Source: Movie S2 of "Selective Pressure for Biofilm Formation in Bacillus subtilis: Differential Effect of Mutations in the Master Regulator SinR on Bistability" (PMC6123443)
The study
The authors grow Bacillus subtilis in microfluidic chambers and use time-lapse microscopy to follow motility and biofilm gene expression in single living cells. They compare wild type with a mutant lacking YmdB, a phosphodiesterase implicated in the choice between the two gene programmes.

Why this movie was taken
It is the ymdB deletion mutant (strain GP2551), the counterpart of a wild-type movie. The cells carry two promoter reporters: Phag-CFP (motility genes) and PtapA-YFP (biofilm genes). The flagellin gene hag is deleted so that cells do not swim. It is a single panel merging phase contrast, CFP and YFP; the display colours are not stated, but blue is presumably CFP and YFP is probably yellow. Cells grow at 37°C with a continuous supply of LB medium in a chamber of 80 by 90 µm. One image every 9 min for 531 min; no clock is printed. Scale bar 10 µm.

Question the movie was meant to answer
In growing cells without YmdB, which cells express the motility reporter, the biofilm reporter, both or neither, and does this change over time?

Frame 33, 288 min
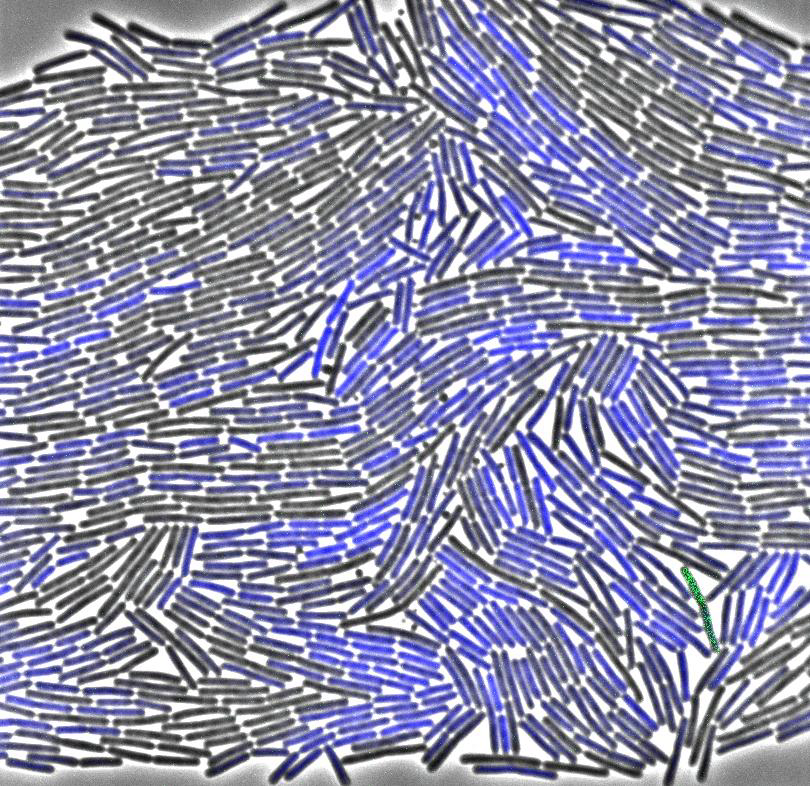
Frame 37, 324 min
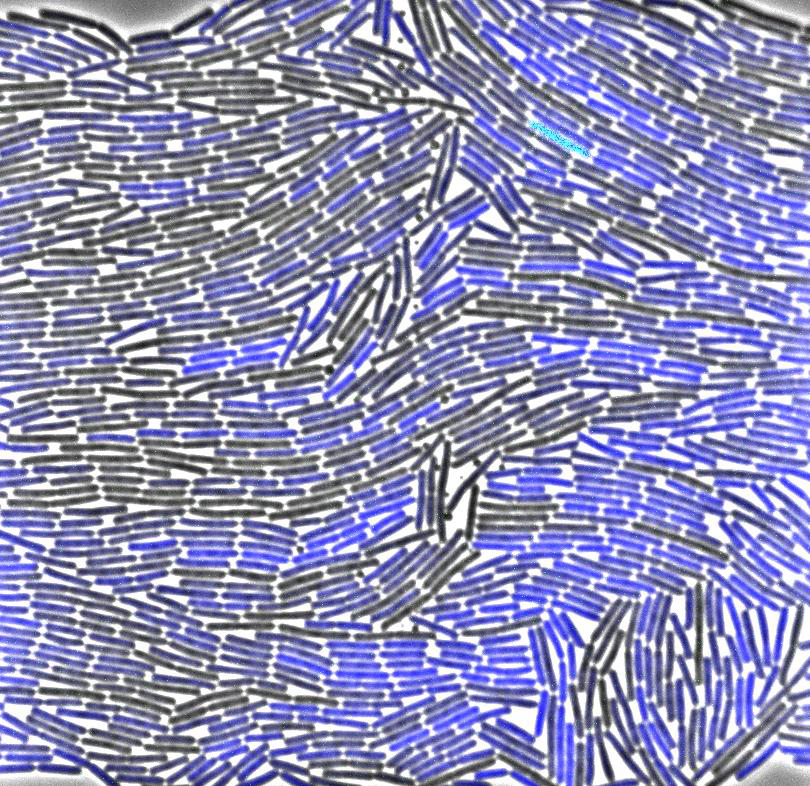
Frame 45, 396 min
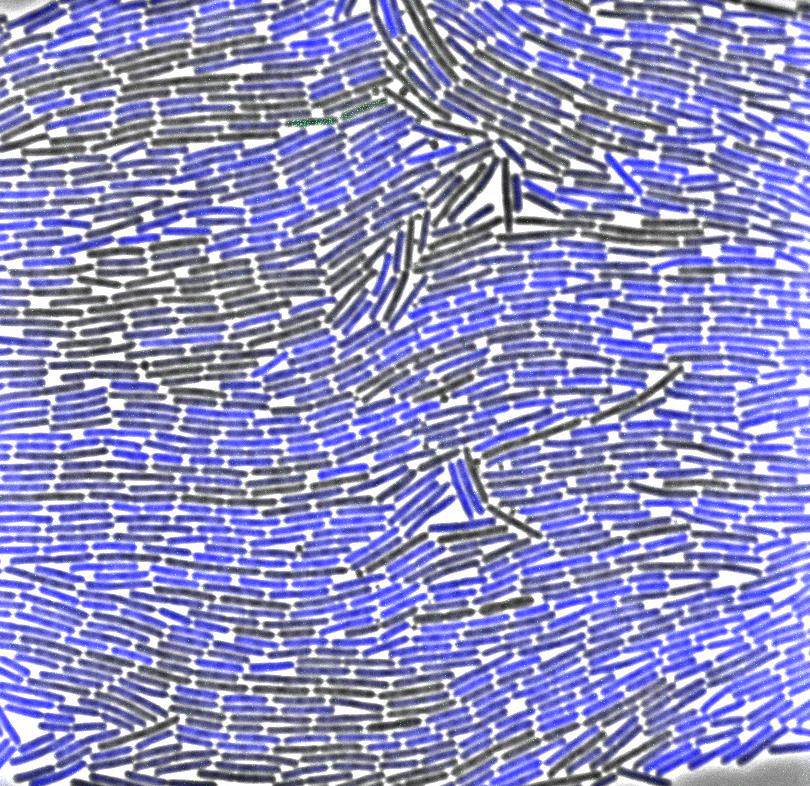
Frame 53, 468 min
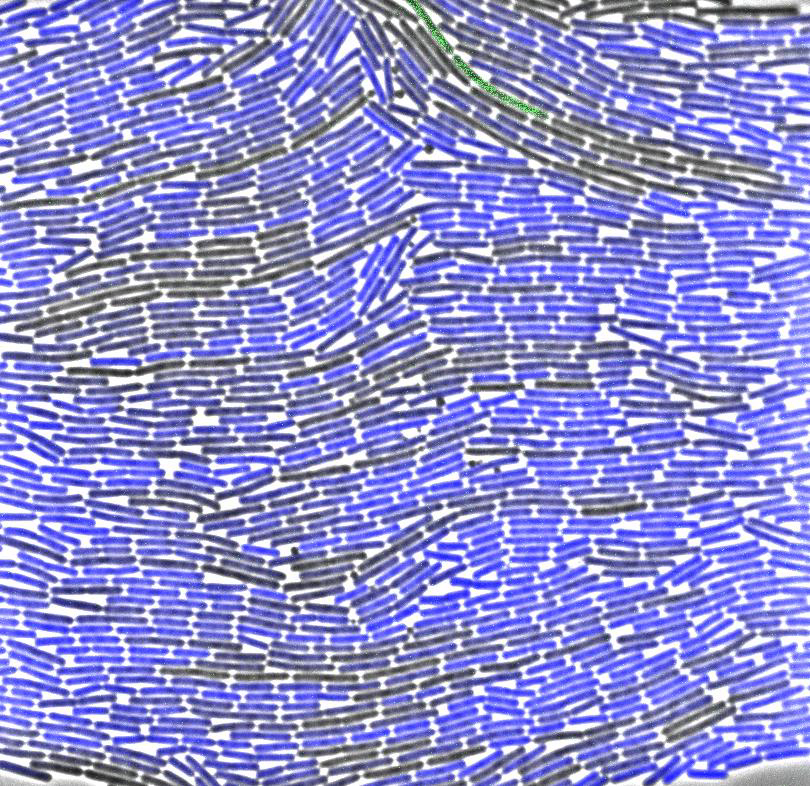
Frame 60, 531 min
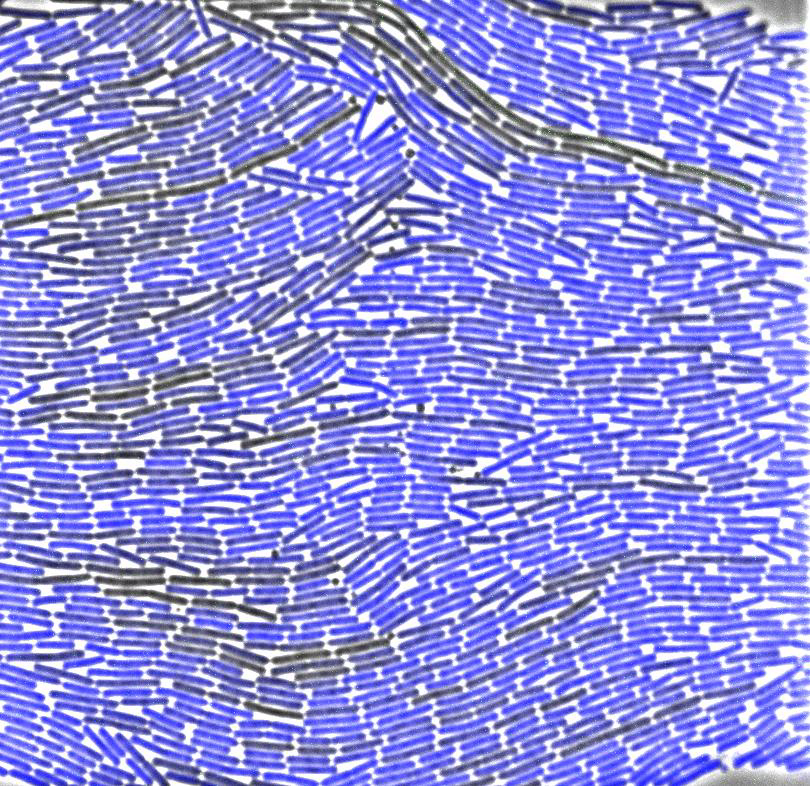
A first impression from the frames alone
Past matrix cells stay joined and CFP-dark after tapA goes quiet, while neighbours turn on Phag. Seen: the bright chain fades from about 468 min to a trace at 531 min, and the earlier faint family has lost YFP by about 450 min. Both stay end to end with no clear CFP, while the dark band beside the bright chain narrows as its other files gain CFP. Established: SlrR bound to SinR represses hag and autolysin genes. Inference: leaving the matrix state may take two steps, with tapA shutting first and the block on hag and separation lasting longer. The cells would then pass through a state that neither reporter shows. Only two lineages support this.

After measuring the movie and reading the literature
Former matrix-gene chains stay dark for a while
In a Bacillus mutant, the only two families of cells that could be followed after briefly switching on a biofilm gene still showed no clear motility-gene signal about 80 to 100 minutes later, while most cells around them had switched it on; two families are too few to show that this delay is longer than in ordinary dark cells.

The decisive comparison, many former matrix lineages against matched dark lineages, cannot be made from this movie: five YFP families appear, only two stay in view long enough to lose their signal, and the wild-type movie gives no support.

In those two, the fluorescence part of the observation holds. The bright chain falls from 98 to 10 display units of YFP between 450 and 513 min with CFP at zero; a YFP trace remains at 531, where 3 of 3 labelled cells are CFP-dark. The faint family loses visible YFP by about 450-477 min, its weak early CFP falls, and 5 of 5 cells in its file read 8 or less at 531. Meanwhile dark cells in the field fall from 9.6% to 2.8%. 'Stay joined' is not established: all cells lie end to end, and CFP-dark cells that never had YFP are also long.

The fading looks like dilution. One tip-to-septum interval doubles in about 38 min, and a fitted hidden offset makes the YFP curve match it (arithmetic on). Synthesis then stopped near 450 min and about 30% of peak YFP remains unseen, so the CFP-dark interval is about 80 min in one family and 100 min in the other.

Whether that is unusual is unclear. About 5% of descendants of tracked never-YFP dark cells stay dark after 72-90 min from the 432 and 450 min starts; by founder it is 1 of 9 against 2 of 2 families (p about 0.055, my arithmetic on). But from 405 and 414 min, 24% and 38% are dark after 72 min. The tracker loses many dark cells and lost the faint family itself. Never-YFP files beside the bright chain were as dark at 504 min and had only begun to rise by 531. Two other families showed CFP while YFP was on, which argues against a general rule.

The authors already plot the transition: Fig. 3D shows a biofilm former becoming black, apparently in this chain, with raw CFP creeping to about 17%. They do not compare delays. SlrR is not measured here, and the key papers on exit from chaining could not be opened. Fig. 2 was read only as a legend.

Verdict: a real CFP-dark interval in two families, largely in print; an extra lag or two-step exit is possible but untested.

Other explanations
1. Ordinary persistence of the CFP-off state, unrelated to past tapA (about 45%). For: never-YFP flanks equally dark at 504 min; dark cells are long whether or not they had YFP; some control starts keep 24-38% dark after 72 min; per-9-min exit rates imply roughly 10-16% survival over 81 min for most of the movie. Against: flanks began to rise by 531 while the ex-YFP file did not; most tracked controls had exited by 90 min.
2. tapA not really off; residual synthesis below the display threshold (about 15%). For: trace YFP at 531, inferred offset, raw YFP still about 22% at the end of Fig. 3D. Against: decay matches dilution without synthesis, but with a fitted offset.
3. Suppressor mutation in sinR, as the paper labels these cells (about 5%). Against: expression fades in both families that could be followed.
4. CFP already restarting below the display threshold. Raw CFP in Fig. 3D rises from 0 to about 17%, either restart or spill from neighbours. This shortens the lag and can combine with any above.

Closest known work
Nearest opened: PMC6123443 (source). Same cells; Fig. 3D already plots the biofilm-to-black transition for one cell. Left as new: only the comparison of how long ex-YFP and never-YFP cells stay CFP-dark, and that is inconclusive.
PMC6282208 (commentary, passages opened): neither-reporter cells exist and types interconvert; no post-matrix delay.
PMC10134886 (passages opened): SinR-SlrR loop as a bistable switch for matrix and chaining; no post-exit dynamics in the passages read.
PMC11187747 (passages opened): model in which SlrR prolongs matrix production; the prolonged state is matrix-on, not tapA-off with hag-off.
Tried but not in the open collection: PMC4019345 (Norman 2013), PMC2998389 (Chai 2010, reversal of chaining), PMC2854391 (Chai 2010, daughter-cell separation). They may contain the idea for ymdB+ strains; unread, so a lead only. PMC7526939 (Lord 2019) seen only in reference lists.

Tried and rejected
Path tracing on phase alone strayed into blue neighbours; replaced by segmentation and YFP-guided tracing. First tracking linked about half of cells; refined flow linked about two thirds. Bright-to-dark links were 6 of 5278, but false dark-cell exits are not measured: 28 of 893 deep-dark links jumped above 45 in one step. Field-wide loss of dark cells was too crude a null because of growth and outflow. Length as a test of chaining failed: merged objects in the YFP class, and dark cells are long anyway. The wild-type test was run and gave no support, with few cells.

